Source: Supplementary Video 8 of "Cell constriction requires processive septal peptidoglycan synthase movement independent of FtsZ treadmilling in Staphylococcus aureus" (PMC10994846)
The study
The authors follow single molecules of cell division proteins in the round bacterium Staphylococcus aureus, and change cell wall (peptidoglycan) synthesis or the cytoskeletal protein FtsZ to see what affects their behaviour.

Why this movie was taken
It compares the parental strain COL (left column) with ColPBP1TP (right column), a mutant whose septal synthase PBP1 lacks transpeptidase (cross-linking) activity. Top row: FtsW-HT, a septal glycosyltransferase that partners PBP1. Bottom row: HT-DivIB, a division protein thought to help activate them. Halo-tagged proteins are sparsely labelled with the dye JF549, so spots can be single molecules. The grey image is the Halo-tag signal at first; panels labelled EzrA-sGFP, at the end, show the division site marker. Coloured tracks run from blue (0 s) to red (180 s). Live cells in rich medium-grown culture, 37 °C, on agarose pads; epifluorescence projections of three planes, every 3 s for 180 s (printed clock). Scale bar 2 µm.

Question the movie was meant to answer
How do single FtsW and DivIB molecules behave over three minutes, and does this differ between the two strains?

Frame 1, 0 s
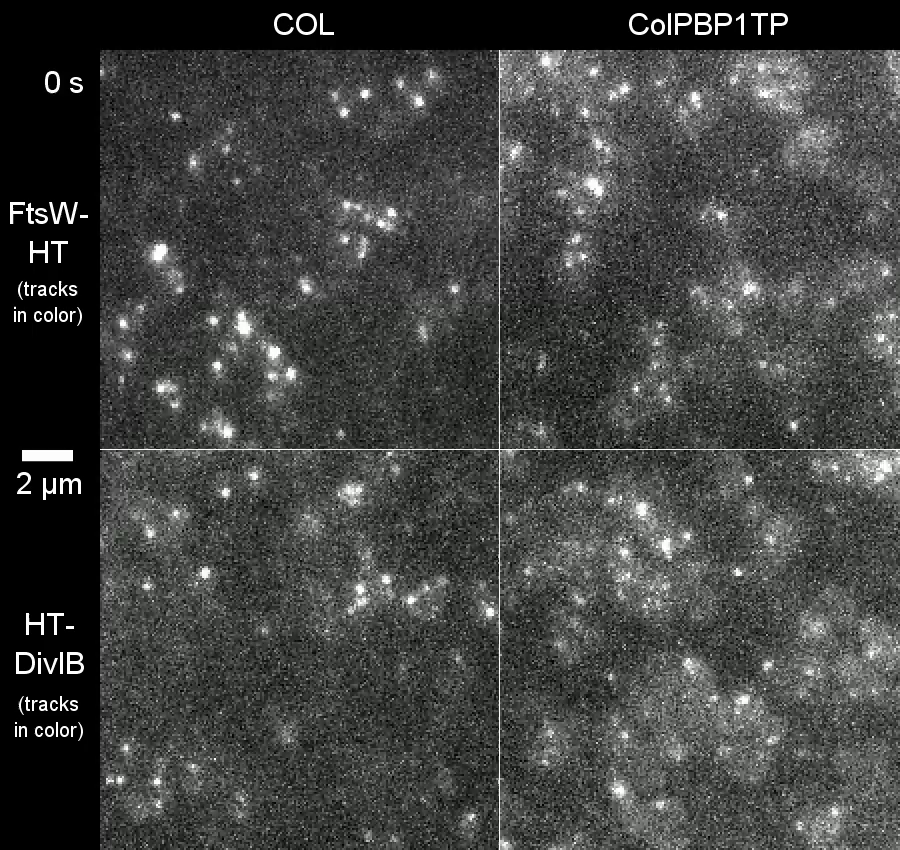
These spherical *Staphylococcus aureus* cells divide by building a peptidoglycan wall inward from the membrane at mid-cell, closing the septum like an iris. FtsZ filaments and EzrA mark and organise the site. FtsW, embedded in the membrane, polymerises lipid II into glycan strands, its partner PBP1 cross-links them, and DivIB, a membrane protein with a large extracellular domain, probably helps activate the pair. An FtsW or DivIB molecule carried with an active synthase complex should travel steadily around the septal ring, as should one towed by treadmilling FtsZ, which in E. coli carries inactive synthases at about 30 nm/s (PMC9525312). One held in place should stay put, and an unbound one should diffuse too fast to stay sharp. Removing PBP1's transpeptidase activity asks whether motion depends on PBP1's own cross-linking; methicillin-resistant strains such as COL tolerate this loss, probably because PBP2A takes over (PMC9426605).

At 0 s, both proteins appear as discrete spots in both strains, so some molecules are localised long enough to be resolved. Several FtsW spots in COL sit less than a cell width apart, probably on the same septum or on adjoining cells; the brightest may hold several molecules. ColPBP1TP shows more cell-sized haze around its spots, for both proteins. This may be mobile molecules, denser labelling, autofluorescence or enlarged cells. Without EzrA here, septal position is unconfirmed, and one frame cannot show motion.

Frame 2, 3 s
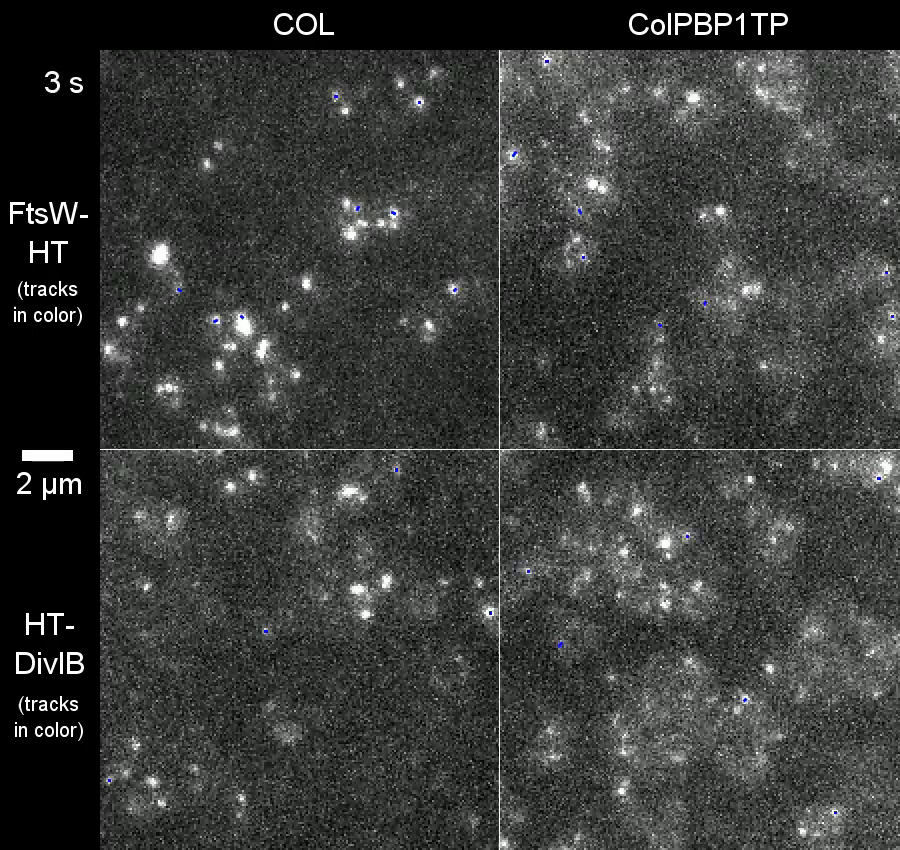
Some FtsW and DivIB molecules stay bound in a slow or stationary state over these 3 s, while others join or leave the visible pool. In both strains many spots reappear almost in place, and the first tracks span only about 0.1–0.2 µm or less. A freely diffusing membrane protein should spread much further, so these molecules are probably held by the division machinery or its substrate. That does not yet separate synthesis-driven movement from immobility: in E. coli, synthesising septal complexes move at about 9 nm/s (PMC9525312), under 30 nm per interval, close to localisation error.

Other spots do not persist. In COL, an isolated bright DivIB spot disappears, as does a lone FtsW spot, while another FtsW spot appears between clusters. Unbinding, bleaching or defocus could explain losses; binding or refocusing could explain gains. The cell-sized haze persists in ColPBP1TP, but no strain difference in motion can be judged yet.

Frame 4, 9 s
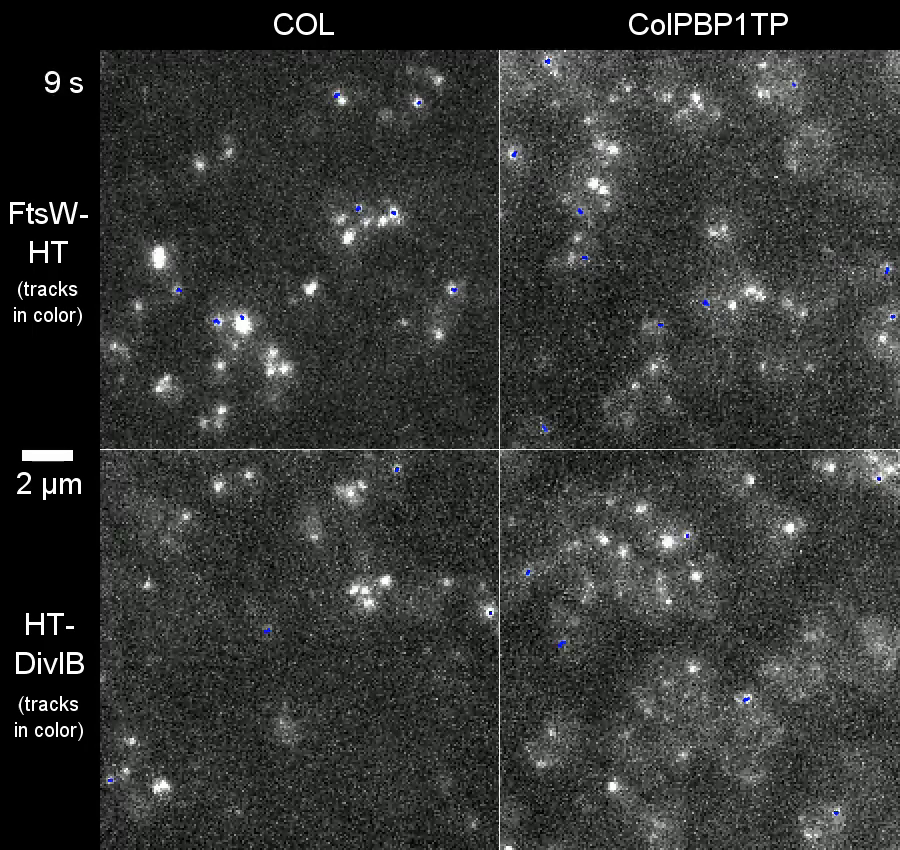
The molecules now fall into two kinetic groups in both strains: some FtsW and DivIB stay held for the full 9 s, while others rearrange between images. Tracks begun earlier are still only short dashes, mostly about 0.1–0.3 µm including the drawn line, so long-lived binding does not obviously require PBP1 cross-linking. At about 10 nm/s, a synthesis-driven molecule would have covered only some 90 nm, so slow processive motion and immobility still look alike.

Around them, in COL, FtsW spots in the crowded lower group regroup from a loose arc into a tight cluster within 6 s, suggesting mobile molecules or exchange within the same cells. In ColPBP1TP, a bright DivIB spot emerges from a hazy, cell-sized patch, possibly a diffusing molecule being captured, though refocusing could do the same. One lone FtsW spot in COL dims and then brightens again, a reminder that brief losses need not mean unbinding.

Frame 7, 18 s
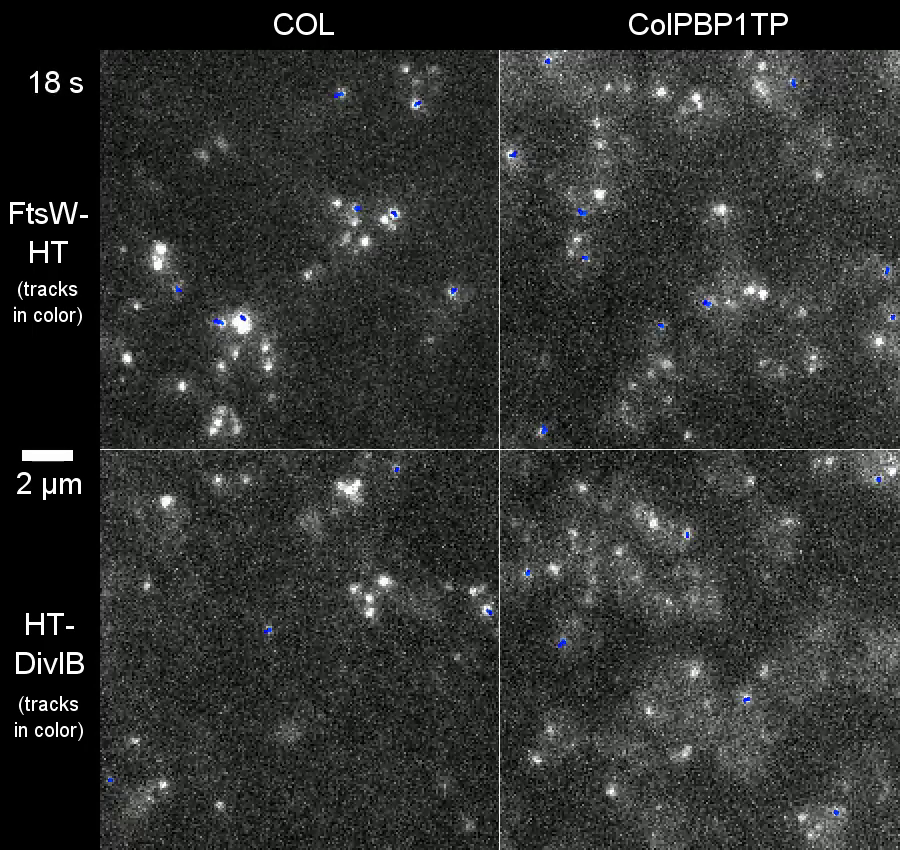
Long-lived binding continues alongside a faster-moving population in both strains. The tracked FtsW and DivIB molecules remain held through 18 s, and most tracks are still within about 0.4 µm, including the drawn line. A few FtsW tracks in COL and ColPBP1TP have lengthened slightly, as slow travel along a septum would, but a synthesis-driven molecule at the roughly 10 nm/s known from other work would cover only about 180 nm by now, so direction is not yet convincing.

Untracked molecules redistribute much faster. The lowest FtsW group in COL changes arrangement at each 3 s step, ending as an arch about 1 µm across, perhaps several molecules spread around one cell's membrane or tilted septum. In COL, a bright DivIB spot appears at a hazy patch, possibly by capture; in ColPBP1TP, a DivIB spot gives way to cell-sized haze, possibly by release. Thus the haze, seen in both strains, may partly be diffusing protein, although refocusing and bleaching remain alternatives.

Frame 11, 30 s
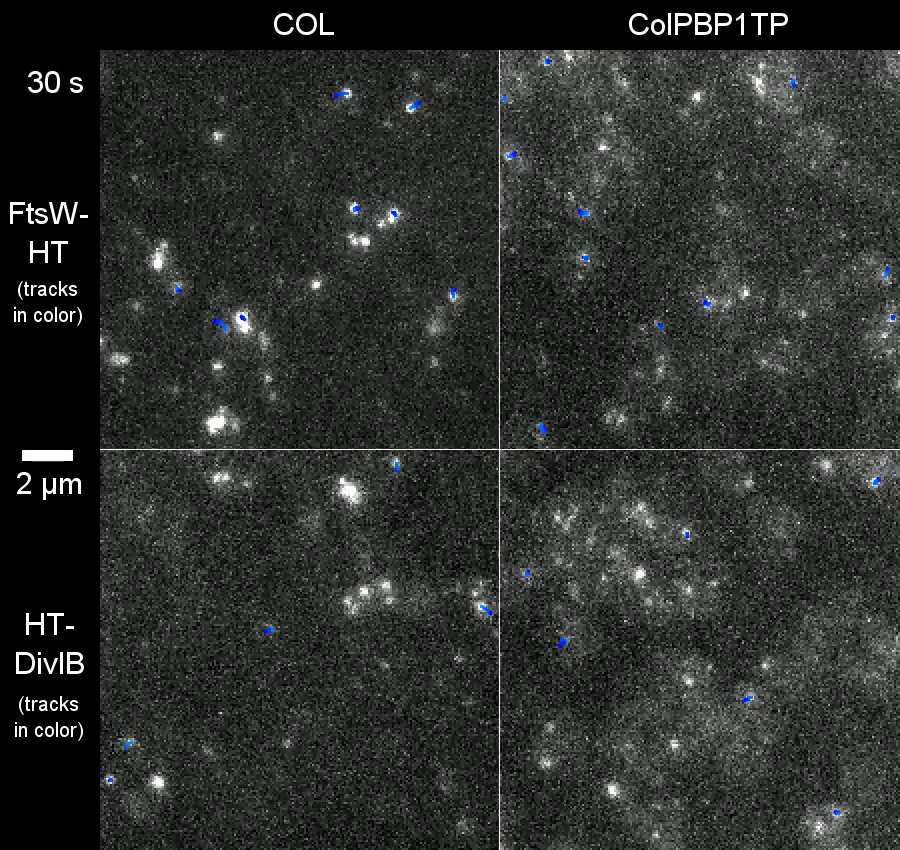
Some FtsW and DivIB molecules now move in a sustained direction, as expected if they ride with a synthase complex along the septum. In COL, three FtsW tracks and the DivIB track nearest the mutant panel have lengthened mostly one way, to about 0.6–0.7 µm including the drawn line. Their net travel of roughly 0.3–0.4 µm in 30 s is close to the 9 nm/s of synthesising complexes in E. coli (PMC9525312), and well below FtsZ treadmilling there. One FtsW path beside the brightest cluster bends, possibly following a tilted ring. Other bound molecules barely advance; they may be paused, held without synthesis, or moving along the viewing axis.

In ColPBP1TP, several FtsW and DivIB tracks also extend, to about 0.4–0.55 µm. Movement may therefore survive without PBP1 cross-linking, and the apparent difference from COL is small and rests on few molecules.

The untracked pool still turns over: in COL, one bright FtsW spot gives way to diffuse signal within 3 s, possibly by release, while a new DivIB track has begun.

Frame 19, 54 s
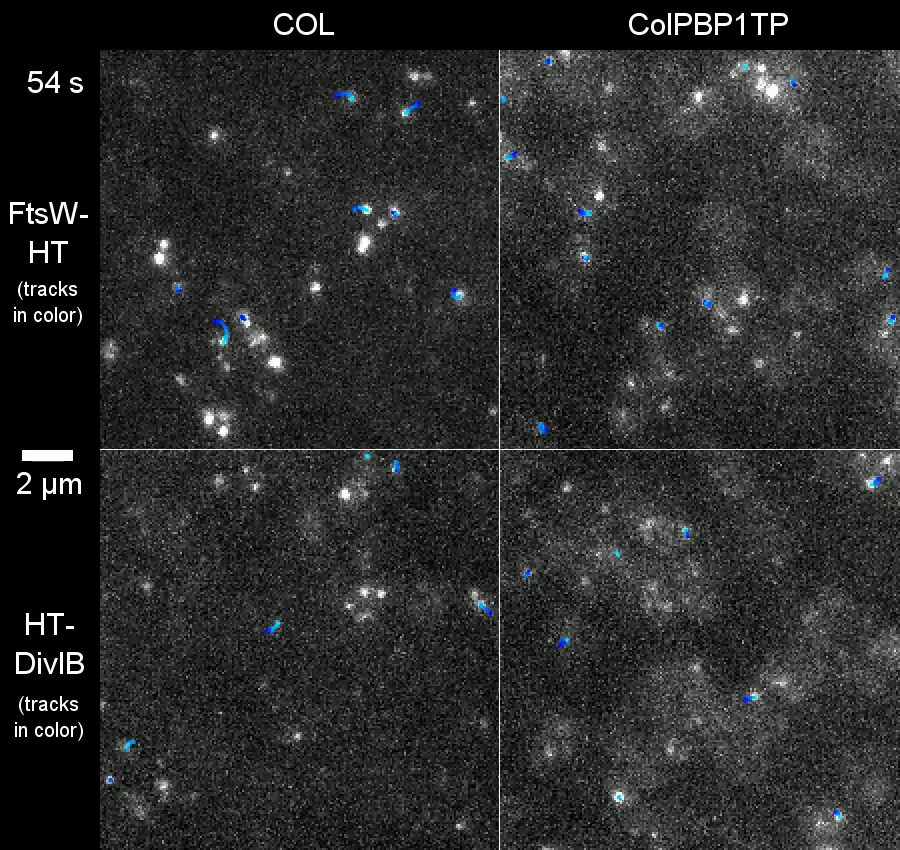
FtsW in COL now travels along curved paths, as expected if it rides with a synthase complex around the septal ring. The track beside the brightest cluster has bent into an arc of about 1 µm, including the drawn line, so it averages somewhat under 20 nm/s, far slower than free diffusion. Another FtsW molecule, nearly still until about 40 s, has since moved almost 0.4 µm sideways, suggesting that a held molecule can start moving, perhaps on joining an active synthase. A DivIB molecule beside the mutant panel has advanced about 0.5 µm along a straight path and slowed, while others stay put.

In ColPBP1TP several FtsW and DivIB tracks reach about 0.55–0.65 µm, against 0.7–1.1 µm for the longest in COL. Movement therefore appears to persist without PBP1 cross-linking, though with shorter runs so far. One of these FtsW molecules has crept about 0.25 µm along its cell edge.

The untracked pool keeps exchanging: in COL, a bright DivIB cluster resolves into several spots about 1 µm across, then is dominated by one. New tracks begin in both strains.

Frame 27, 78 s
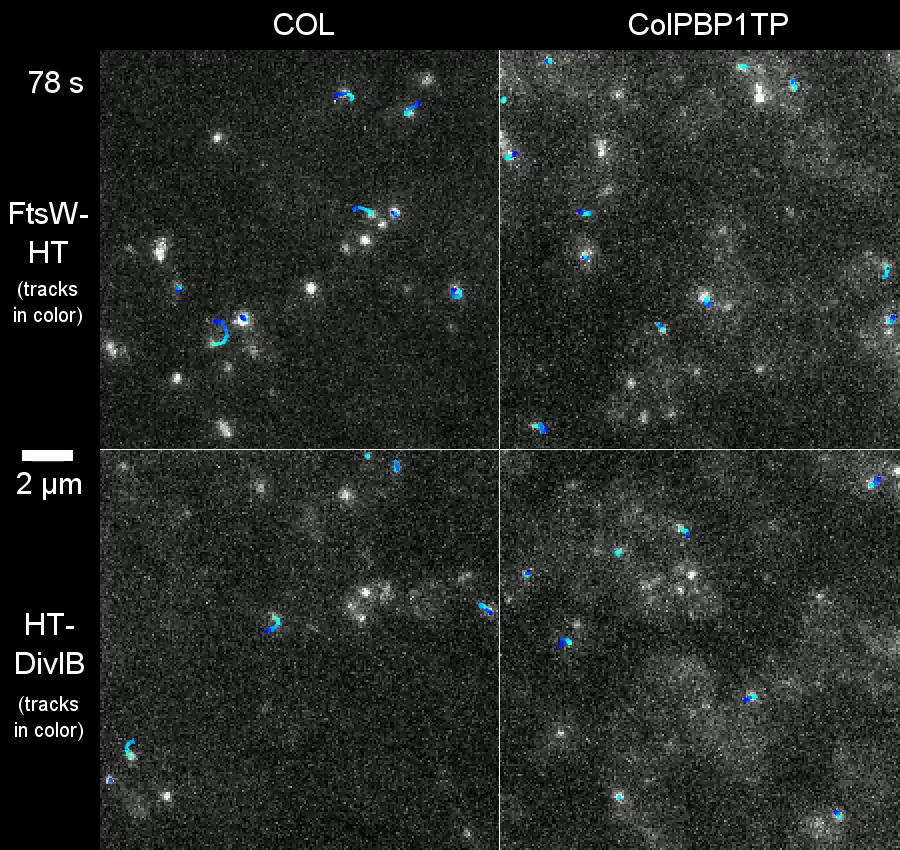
FtsW and DivIB in COL now show the same kind of motion, consistent with both riding synthase complexes around the septal ring. The FtsW molecule on the long arc has gone about another 0.5 µm in 24 s, roughly 20 nm/s, and is heading back along a near-semicircle a little under 1 µm across. That fits part of a septum seen almost face-on; if the ring is about that wide, a lap would take over two minutes. The straight FtsW run reached its far end at about 63 s and has begun to return beside its outward path, as a circuit seen edge-on would. A third FtsW, otherwise confined, has curled through a loop only about 0.3 µm across, possibly on a nearly closed septum. Two DivIB tracks have also bent into hooks, suggesting that DivIB travels with active complexes, although shared motion does not prove they share a complex.

In ColPBP1TP, several FtsW and DivIB tracks creep to about 0.55–0.6 µm. One FtsW there has turned back and, since about 70 s, has run past its starting point. Movement without PBP1 cross-linking therefore looks real but shorter so far, though edge-on septa would also shorten paths.

Untracked FtsW in COL still appears and vanishes within 3–6 s, consistent with brief binding or movement through focus.

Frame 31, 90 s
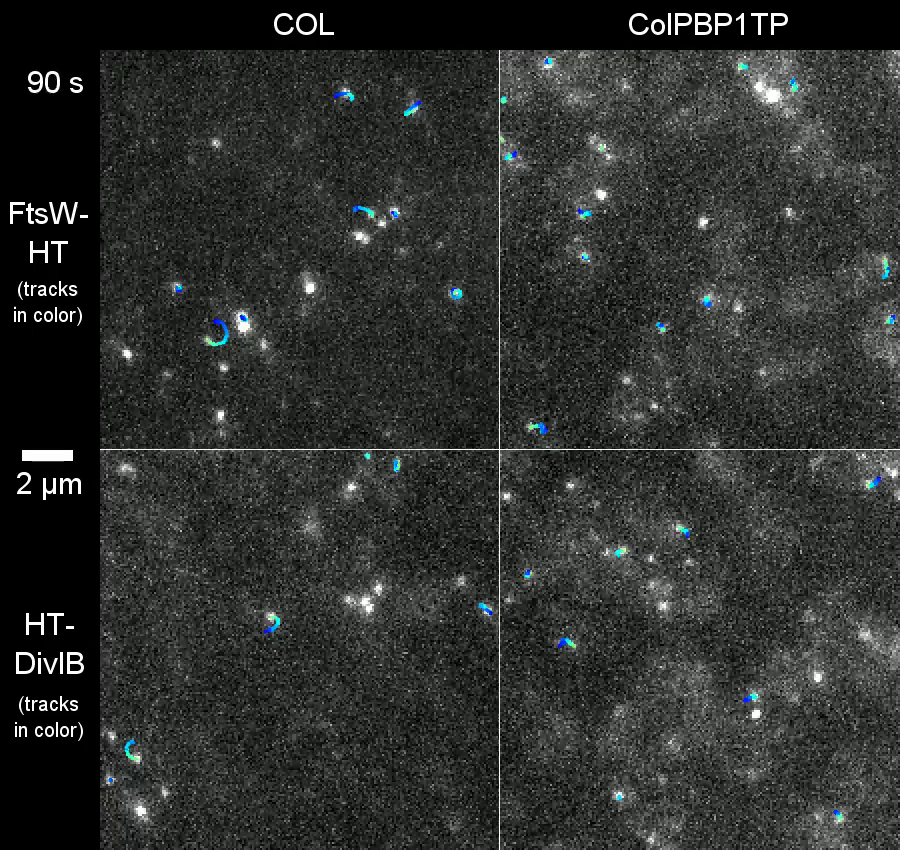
Directional travel now shows more clearly without PBP1 cross-linking. In ColPBP1TP, the FtsW molecule that turned back keeps running along a cell edge, at about 15–20 nm/s, as fast as FtsW in COL. One DivIB molecule has gone about 0.2 µm in 12 s, its path bending like the hooks in COL. These paths now span roughly 0.7–0.8 µm, including the drawn line. Glycan synthesis, perhaps by FtsW, can therefore probably still move these complexes. Other mutant molecules, like some in COL, hardly move.

In COL, FtsW continues along the long arc at about 20 nm/s, both DivIB hooks curve further, as on tilted or face-on septa, and the straight FtsW run continues its return.

Exchange continues beside these runs. One mutant FtsW spot has stayed put since 81 s, probably after capture, while one in COL appears only at 84 s. A bright DivIB spot appears by 90 s close to a tracked molecule in the mutant; binding or refocusing could explain it.

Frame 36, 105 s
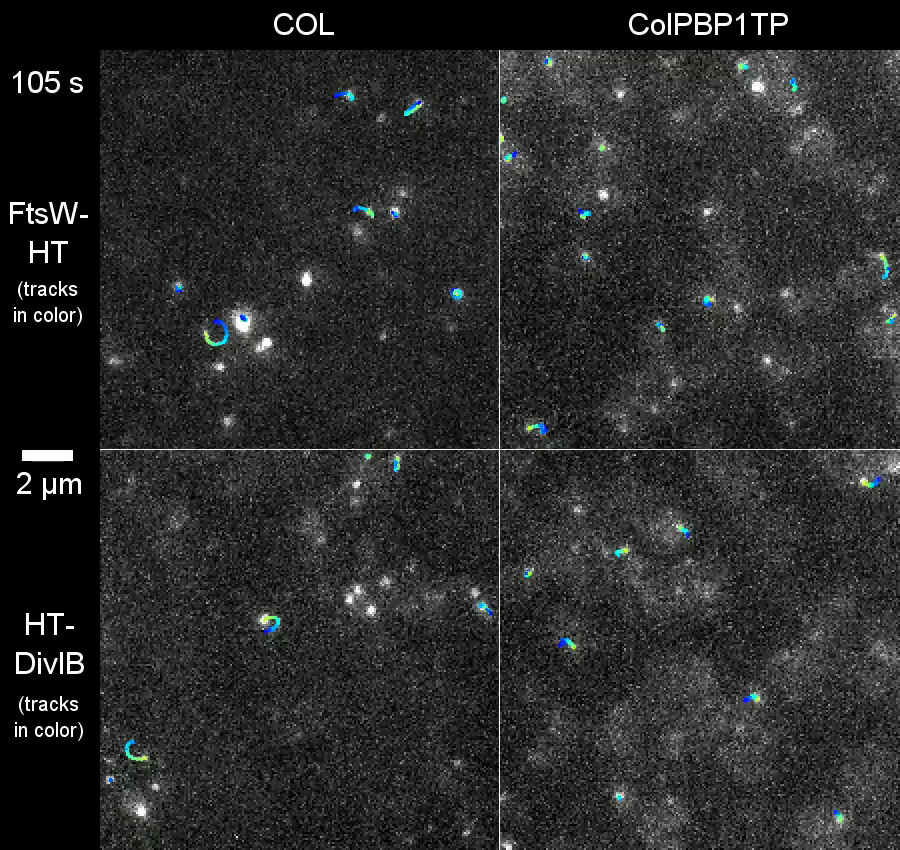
FtsW in COL has now carried its path about three-quarters of the way around a ring roughly 0.9–1 µm across. It adds about 0.3 µm in 15 s, still near 20 nm/s and in the same rotational sense. This is the clearest evidence so far that a complex can circle a septum processively, probably driven by glycan synthesis, rather than wander in the membrane; speed alone does not exclude towing by FtsZ. The straight FtsW run has come most of the way back, out in about 60 s and home in about 40 s, as around an edge-on ring. One DivIB molecule in COL has traced about two-thirds of a smaller loop, about 0.7 µm across, and another rounds its hook. The smaller loop could be a tilted or more constricted septum.

In ColPBP1TP, FtsW on its long arc gains almost another 0.3 µm, keeping nearly 20 nm/s, so a complex can reach COL speed without PBP1 cross-linking. One DivIB path bends and gains about 0.3 µm, mostly between 96 and 102 s, though a neighbouring bright spot could confuse the tracking. No loop has formed there.

The bright mutant DivIB spot beside a tracked molecule is gone by 93 s, and another that held its place until 96 s is gone by 99 s, consistent with short binding or bleaching.

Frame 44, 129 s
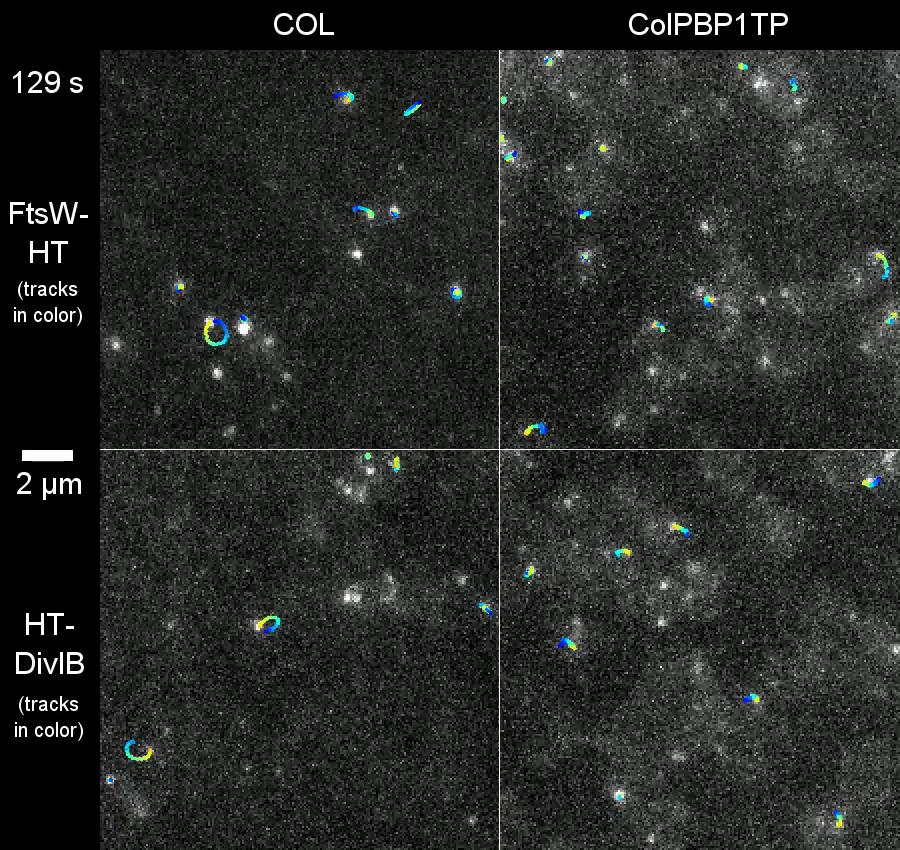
In COL, FtsW has now almost closed a full lap of a ring about 0.9 µm across. It adds roughly 0.4–0.5 µm in 24 s, always in the same sense and at about 20 nm/s, so this complex stays engaged for around two minutes, probably powered by glycan polymerisation. DivIB in COL carries on similarly: one hook turns further, and the loop path runs on past its start, stretching to about 0.9 by 0.6 µm. That favours a tilted septum over the more constricted one I suggested earlier.

Without PBP1 cross-linking, one DivIB molecule advances another 0.3 µm and a few FtsW tracks gain about 0.2 µm. The fast mutant FtsW stalls at about 115 s, after covering some 0.8 µm of arc in 45 s, so its run ends early rather than being slow throughout.

Other FtsW molecules in COL stay visible but fixed, a genuinely held state, whereas the straight FtsW track stopped growing close to its start at about 110 s with no spot left on it, after release or bleaching. A bright untracked DivIB cluster in COL also disperses or bleaches between 120 and 126 s.

